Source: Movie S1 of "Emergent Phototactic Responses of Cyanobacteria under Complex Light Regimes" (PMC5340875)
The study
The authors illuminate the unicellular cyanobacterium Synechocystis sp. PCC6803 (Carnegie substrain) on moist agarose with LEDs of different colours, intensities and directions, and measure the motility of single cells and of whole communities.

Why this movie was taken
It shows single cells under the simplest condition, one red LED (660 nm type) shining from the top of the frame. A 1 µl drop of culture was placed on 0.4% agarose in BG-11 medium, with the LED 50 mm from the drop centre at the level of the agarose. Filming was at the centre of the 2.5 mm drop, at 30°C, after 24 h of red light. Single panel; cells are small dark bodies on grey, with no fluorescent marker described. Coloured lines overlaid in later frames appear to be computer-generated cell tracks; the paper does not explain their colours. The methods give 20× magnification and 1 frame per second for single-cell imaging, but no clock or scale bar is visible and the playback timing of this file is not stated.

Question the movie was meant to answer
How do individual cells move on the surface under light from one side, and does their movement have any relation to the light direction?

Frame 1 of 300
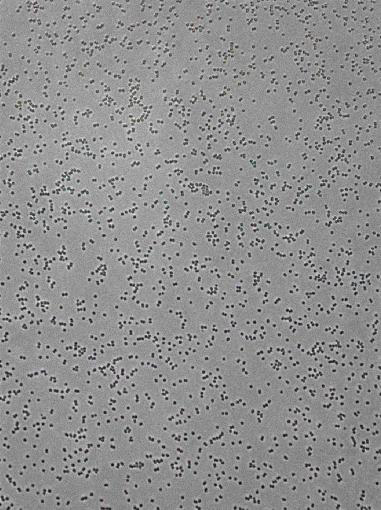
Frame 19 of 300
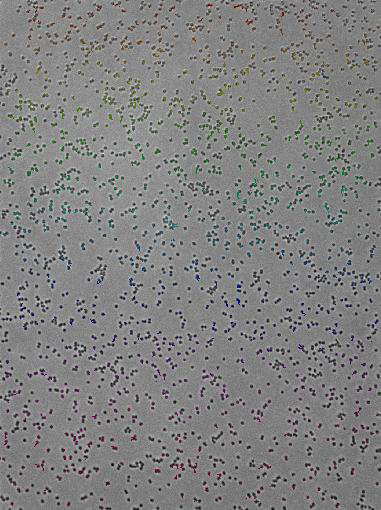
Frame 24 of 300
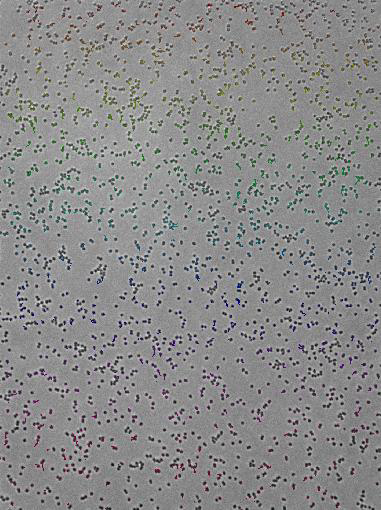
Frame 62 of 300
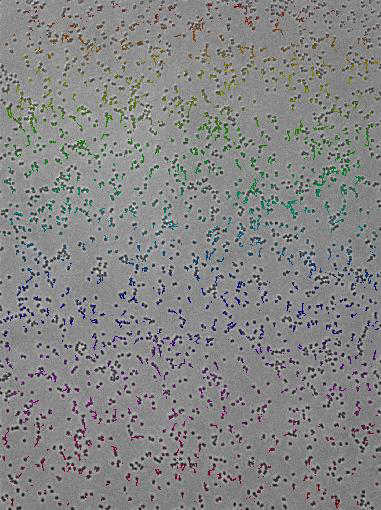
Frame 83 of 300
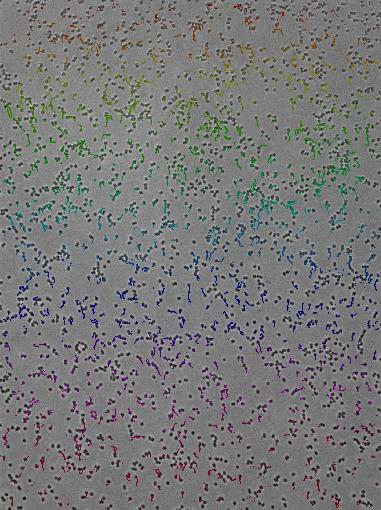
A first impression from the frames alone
Lasting split between still and mobile neighbours. Of 493 cells followed through six 40-frame windows, about a quarter never moved half a diameter in any window and a few moved in five or six. Cells active early tended to stay active late. Neighbours share nearly the same light and surface, so the difference probably lies in each cell: pilus number, motor state, adhesion or cell-cycle stage. The persistence comes from the frames; the cause is inference.

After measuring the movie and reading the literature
Cells keep their pace, but only briefly
In one movie, cells of a light-seeking bacterium that were slow or fast tended to stay so from one 40-frame stretch to the next, but the difference faded over a couple of hundred frames and the cells did not fall into two clear groups.

Under one red light the cells creep slowly toward the lamp, and moving cells sit beside cells that seem stuck. Is this a lasting division between two sorts of cell?

Two limits come first. There is only one movie, and the tracker was not tested against known identities. Fewer than half of the starting cells (866 of 1903) could be followed for 240 frames, and those lost were more mobile.

The persistence itself is real within those limits. Of 866 cells, 178 never shifted by half a diameter within any of six windows, where a single shared rate predicts 77; 75 were active in five or six windows, where shuffling predicts 15. Stage drift is negligible. The excess survives other thresholds, early frames with little overlay, and 508 tracks without large jumps. It is not seen as a binary excess in the 43 most isolated cells.

'Lasting split' is too strong. Correlation between windows falls from 0.27 to about 0.1. Cells form one broad hump of mobilities, and most cells with no active window still crept: only 6% of the 866 stayed within 1.25 pixels. Among six simple models, identical cells switching slowly between quiet and mobile conditions fit best, but a mixture of two switching types is practically tied, so a lasting component may exist. A graded, slowly drifting speed was not modelled.

The cause is untested. Memory was absent in cells that had moved 4-8 pixels but present after 2-4. That suits switching, and equally a cell-sized sticky spot or identity swaps. Surface patches cannot be ruled out: non-contact neighbours were unrelated in the first window, yet a planted patch was barely detected by the same test, and total activity shows weak correlation over tens of pixels. Crowding made no clear difference. Close neighbours agreed somewhat more than chance, perhaps as sisters or by tethering. Nothing here measures pili, motors or cell cycle.

The paper plots a motile fraction near 0.4 under red and green light and mentions population heterogeneity, but in the parts I opened it does not follow persistence per cell. Switching states were assumed in earlier models cited by PMC3763999, which I did not read, and slime-dependent speed is known. What remains is a modest measurement: motility level persists per cell for a time, then fades. Following well-spaced cells with labelled pili for an hour, on fresh and pre-slimed agarose, would separate cell from surface.

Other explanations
1) Cell-sized local surface or adhesion state (own slime, sticky spot): 0.2. For: memory is strongest in pairs that stayed within 2 px (lag 2 r=0.29, n=3149) and absent after 4-8 px. The same-place, different-cell test gave r=0.10, 0.04, 0.21 with n=205, 155, 94, too weak to decide. Broad patches are not excluded: window-1 correlation in non-contact cells was -0.01 to 0.02 at 6-20 px, but a planted patch carrying 15% of variance reached only 0.05-0.07 (z 1.4-2.3). Total activity does correlate in space: 0.10 at 9-13 px (z 2.7) and 0.04 at 20-40 px (z 3.1); all-cell window 1 gives 0.014 at 20-40 px (z 2.6). Activity also varies slightly with position along the light axis (rho -0.08, p=0.0004).
2) Fixed intrinsic differences (pilus number, cell-cycle stage): 0.15. For: excess of zeros, residual correlation near 0.1, near-tie of the two-type switching model. Against: decay with lag, worse BIC for purely fixed models.
3) Contacts and crowding: 0.05. Active fraction 0.41, 0.39, 0.40, 0.33 with 0, 1, 2, 3+ contacts (n=1203, 576, 115, 9). Near neighbours agree: r=0.18 at 2-4 px (337 pairs), 0.11 at 4-6 px (686), and 0.32 for total activity at 4-6 px (115 pairs, z 3.3). Sisters, tethering, patches or cross-talk could give this; without contacts 4-6 px is 0.07 (z 1.3).
4) Tracking, overlay or optical artefact as the whole cause: 0.1. Against: early low-overlay frames and clean tracks keep the effect. For: darker-appearing cells are slightly less active (rho -0.10, p=2e-5), and isolated cells (N=43) lack the binary excess.

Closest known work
Nearest opened: PMC5340875 (source). Same strain and assay; reports a partial motile fraction. What is left as new is only the per-cell persistence over windows and its decay, in one field.
PMC3763999 (opened): cells speed up on others' slime; says earlier models assume local interactions or switching between discrete states, citing Galante 2012, Levy and Requeijo 2008 and Bhaya 2008. Same: switching idea and surface dependence. Differs: no per-cell persistence in the passages read.
Those three, plus Burriesci and Bhaya 2008 and Chau 2015, were not read. Galante 2012 is listed as PMC3409318 and was not opened, so persistence of stationary and moving cells may already be reported there. A guessed id for Chau 2015 was not in the collection.
Opened by keyword only: PMC4758948 ('motile cells' as a subset), PMC5736714 and PMC7237038 (models with heterogeneous light sensing), PMC8609350 and PMC7690835 (nothing found).

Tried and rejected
First detector run returned nothing. A brightest-channel detector took track lines for cells and was dropped. Fixed-position occupancy was rejected as a stillness measure: chance occupancy at shifted points is 26-38%, and passing origins include cells that moved a median of 4 px. Place-versus-cell test had too few visits. Near pairs: activity concordance 0.58 against 0.52 for pairs 6-13 px apart; direction cosine 0.18-0.36 against 0.13 at 9-13 px; cannot separate sisters from tethering or cross-talk. Part of a check stopped with an error and was rerun in a check.

